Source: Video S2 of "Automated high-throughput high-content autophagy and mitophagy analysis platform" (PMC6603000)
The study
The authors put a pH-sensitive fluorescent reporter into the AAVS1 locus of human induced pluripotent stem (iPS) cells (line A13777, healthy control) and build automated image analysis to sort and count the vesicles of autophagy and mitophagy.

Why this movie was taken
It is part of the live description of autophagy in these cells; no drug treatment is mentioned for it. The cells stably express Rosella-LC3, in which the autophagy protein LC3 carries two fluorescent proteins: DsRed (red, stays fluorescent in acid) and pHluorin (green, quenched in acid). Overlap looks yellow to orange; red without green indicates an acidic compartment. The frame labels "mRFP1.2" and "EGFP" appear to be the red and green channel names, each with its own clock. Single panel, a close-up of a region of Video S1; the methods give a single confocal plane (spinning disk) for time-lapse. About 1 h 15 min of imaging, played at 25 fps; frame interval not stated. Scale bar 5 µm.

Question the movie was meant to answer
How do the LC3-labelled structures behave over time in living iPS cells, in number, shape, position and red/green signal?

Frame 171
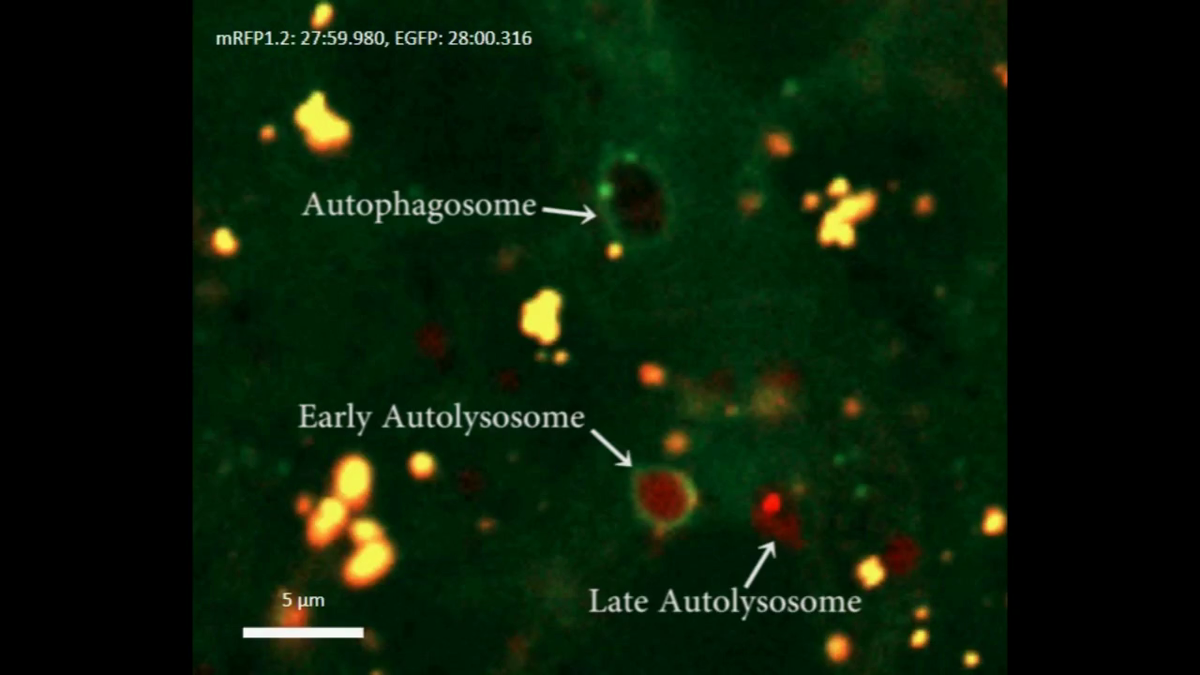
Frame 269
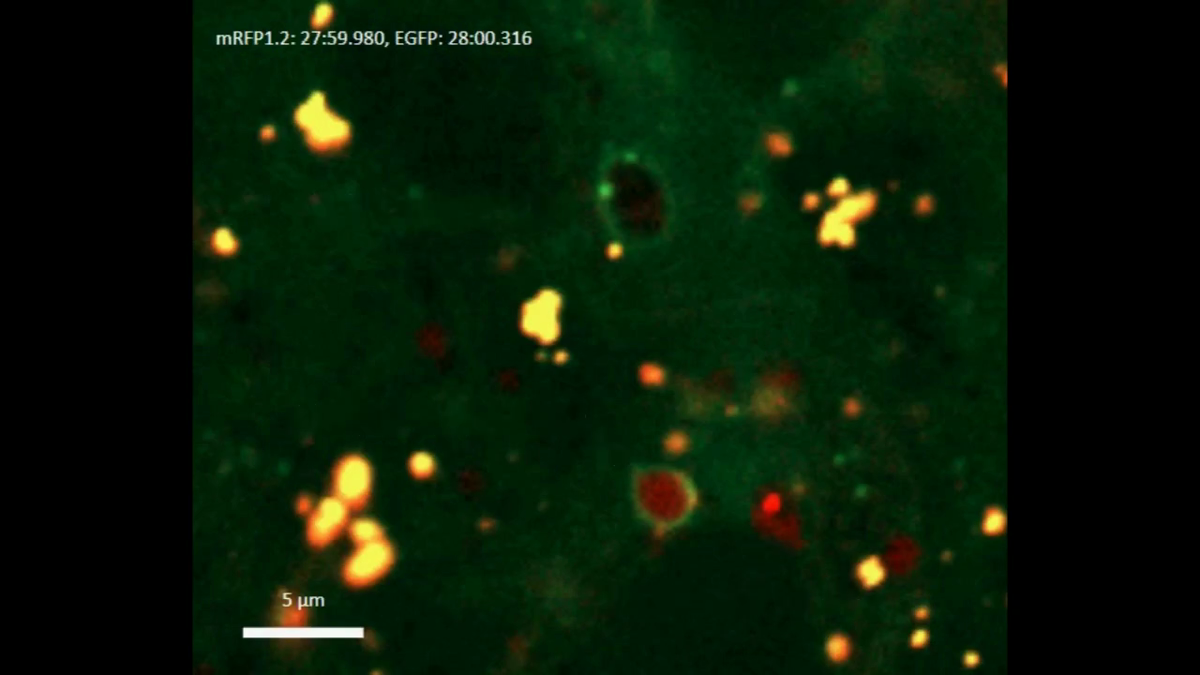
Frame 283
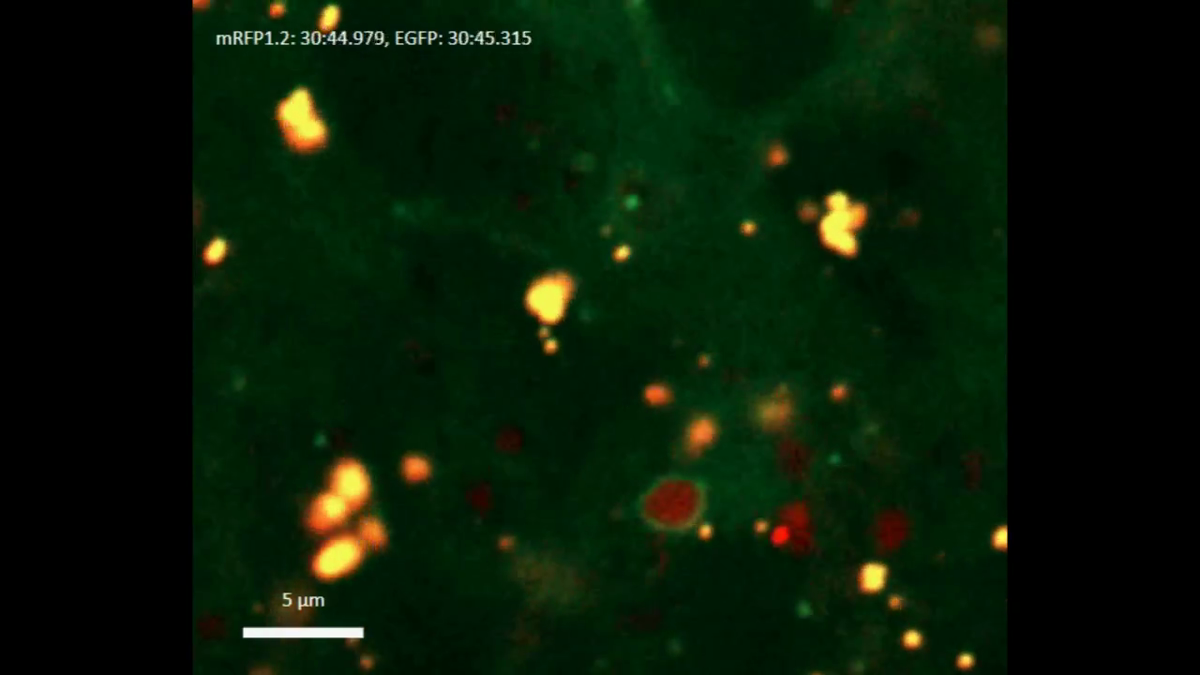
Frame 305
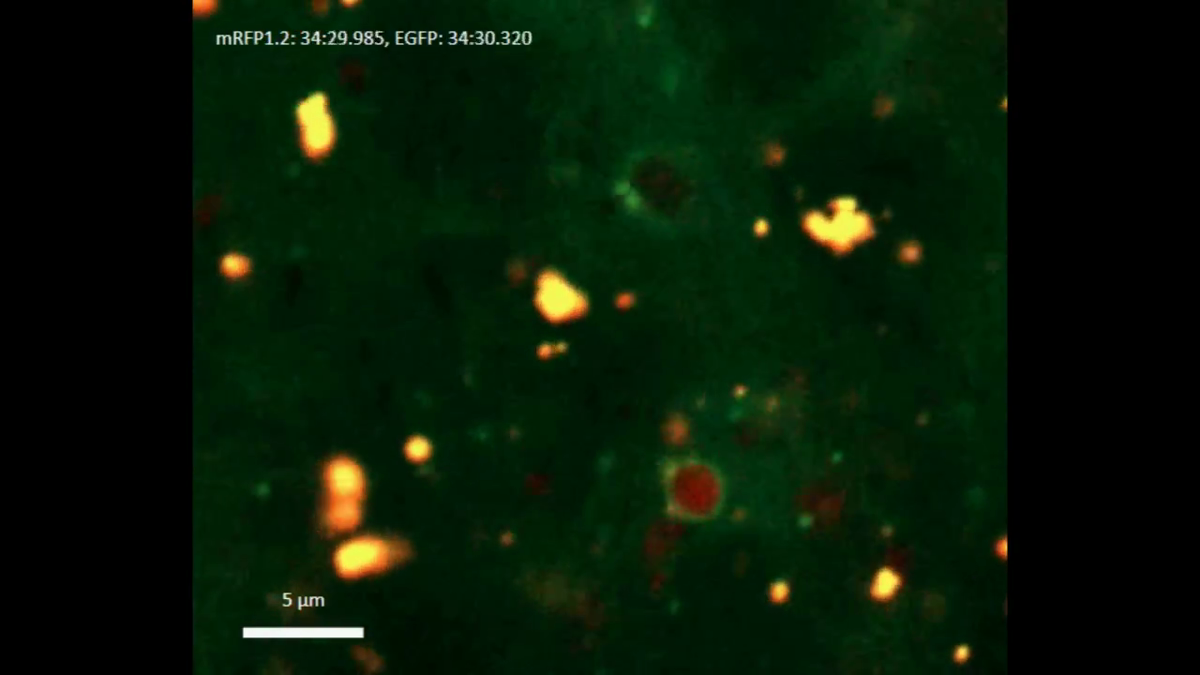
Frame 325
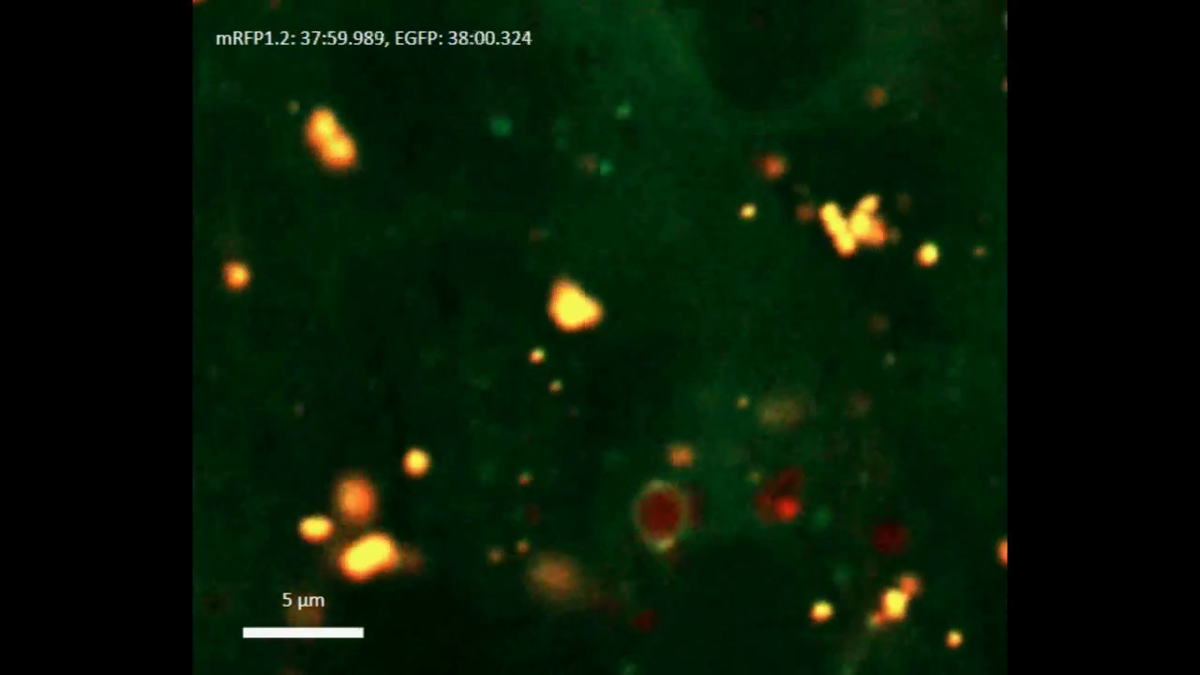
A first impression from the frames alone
An acidic compartment keeps an LC3 rim with working pHluorin for about 48 minutes. Frames: a DsRed-rich lumen inside a pHluorin rim is recognisable from about 26:15 to 74:30, apart from a faded interval near 51:45 to 57:30, and it stretches and rounds up repeatedly. Known: LC3 on the outer face of autolysosomes is thought to be removed by ATG4, so little should remain. Inference: removal is slow here, cytosolic LC3 is continually re-added, or LC3 was conjugated directly to a single membrane on an acidic organelle. The last reading would make 'early' a different compartment class rather than a passing stage. Identity across the faded interval is probable, not proven.

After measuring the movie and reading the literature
Acidic vesicle keeps its LC3 coat 48 minutes
In one recording, one large vesicle whose inside looks acidic keeps a nearly complete coat of the autophagy protein LC3 for at least 48 minutes (apart from about 6 minutes when it is blurred), while a red neighbour measured the same way shows no coat.

Cells wrap unwanted material in membranes carrying LC3 and deliver it to acidic lysosomes. LC3 on the inside is then digested, and LC3 on the outside is commonly said to be stripped off. The reporter loses its green light in acid and keeps its red, so a red vesicle with a green rim suggests an acidic inside with LC3 still outside.

Acidity, membrane number and LC3 turnover were not tested in this movie and cannot be. What can be checked is the rim, in one vesicle of one recording.

It is there. The vesicle comes into view at about 26 minutes and still has a rim in the last frames. Outside a blurred interval the rim is 1.6-2.0 times the nearby cytosol, where random spots give 1.09, and covers 83-98% of the circumference, where random spots give 14%. A red neighbour followed in the same frames has 9-26% coverage and no excess. A second tracked control failed and was dropped. The rim's absolute brightness falls modestly, from 77 to 66 with a low of 54, but relative to cytosol it ends about as it began. Lumen red halves, which may be digestion or bleaching. The vesicle also elongates and rounds up.

From 51.5 to 57.3 minutes the rim is not demonstrated. A dim red disc stays beside the same bright granule, so this is most likely one object leaving focus.

There is no independent repeat. Video S1 is the wider view of the same recording, and a search there found only this vesicle.

The source paper already has the class. It labels this vesicle 'Early Autolysosome', draws the rim in Figure 1A and calls the class transient. Figure 3 counts it under drugs at endpoints. I found no lifetime. What remains new is a minimum duration for one vesicle.

Why the coat lasts is open. Outer LC3 may simply be removed slowly: an earlier study notes that removal by ATG4 in living cells is poorly documented and perhaps unnecessary. Or LC3 may be attached to a single-membrane vacuole, as on monensin-treated entotic vacuoles, where bleached LC3 returns. The dark lumen of the vacuole labelled 'Autophagosome' hints at such vacuoles here, but the red lumen fits ordinary autophagy and the size is within the paper's lysosome range. Photobleaching the rim, ATG16L1-WD40 mutants and correlative electron microscopy would decide.

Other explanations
1. Squeezed cytosol or optical edge, about 5%. Against: neighbour A, coverage 0.09-0.26, and checks. A is smaller or irregular and not a perfect match.
2. Docked small vesicles forming the ring, about 7%. For: bright spots on the rim and a granule within 0.4-3 µm. Against: near-complete coat with saturated rays excluded. No Z-stack, not excluded.
3. Different objects before and after the faded interval, about 5%. Against: a dim disc is present in the 24 frames shown for 50.8-57.9 min beside the same granule; granule steps were printed for only some frames (0.04-0.58 µm).
4. Unquenched inner-membrane LC3, about 5%: lumen green is below cytosol from the first clear frames.
5. Bleaching explains the falling lumen red: open. Red controls do not fall (61, 51, 49, 57, 56, 64, 58) but were thresholded, and A's red is dominated by its granule. Whole-field 99th-percentile red falls 246 to about 165. I therefore do not claim digestion.

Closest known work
Nearest, opened in part: PMC6603000 (source): same vesicle and rim, class called transient. What is left as new: the minimum duration and the steadiness of the rim in 1 vesicle.
PMC6526816 (passages): little LC3 suggested on the outer membrane of autolysosomes, little data tying ATG4 to removal in vivo, removal perhaps not required. Same issue; no vesicle lifetime in passages read.
PMC5813257 (passages): GFP-LC3 on entotic vacuoles and bead phagosomes after monensin returns after bleaching, read as continuous recruitment. Closest mechanism; different stimulus, cells and cargo.
PMC8732932 (passages): acidic and neutral LC3/LAMP1 vesicles tracked; no rim lifetime in passages read.
PMC4207750 (passages): pHluorin-mKate2-LC3; states cytosolic-face LC3-II is delipidated by Atg4.
PMC13199463 (passages): LC3-Rosella population counts.
PMC8408152, PMC11361636, PMC9082624: abstracts only.

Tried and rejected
First tracker off-centre and on other objects before frame 160; replaced by a ring fit, whose values at about 54-56 min are not used. Control B discarded after tracking failure. Thresholded bleaching control is biased. Search for a second example in Video S1 found none; green rings at its upper right lack a clear red lumen. The argument from vesicle size for CASM was weakened by Fig 3E. Searches for a published lifetime of outer LC3 on acidified vesicles gave no match. Rim thickness and history before 26 min were not measured.

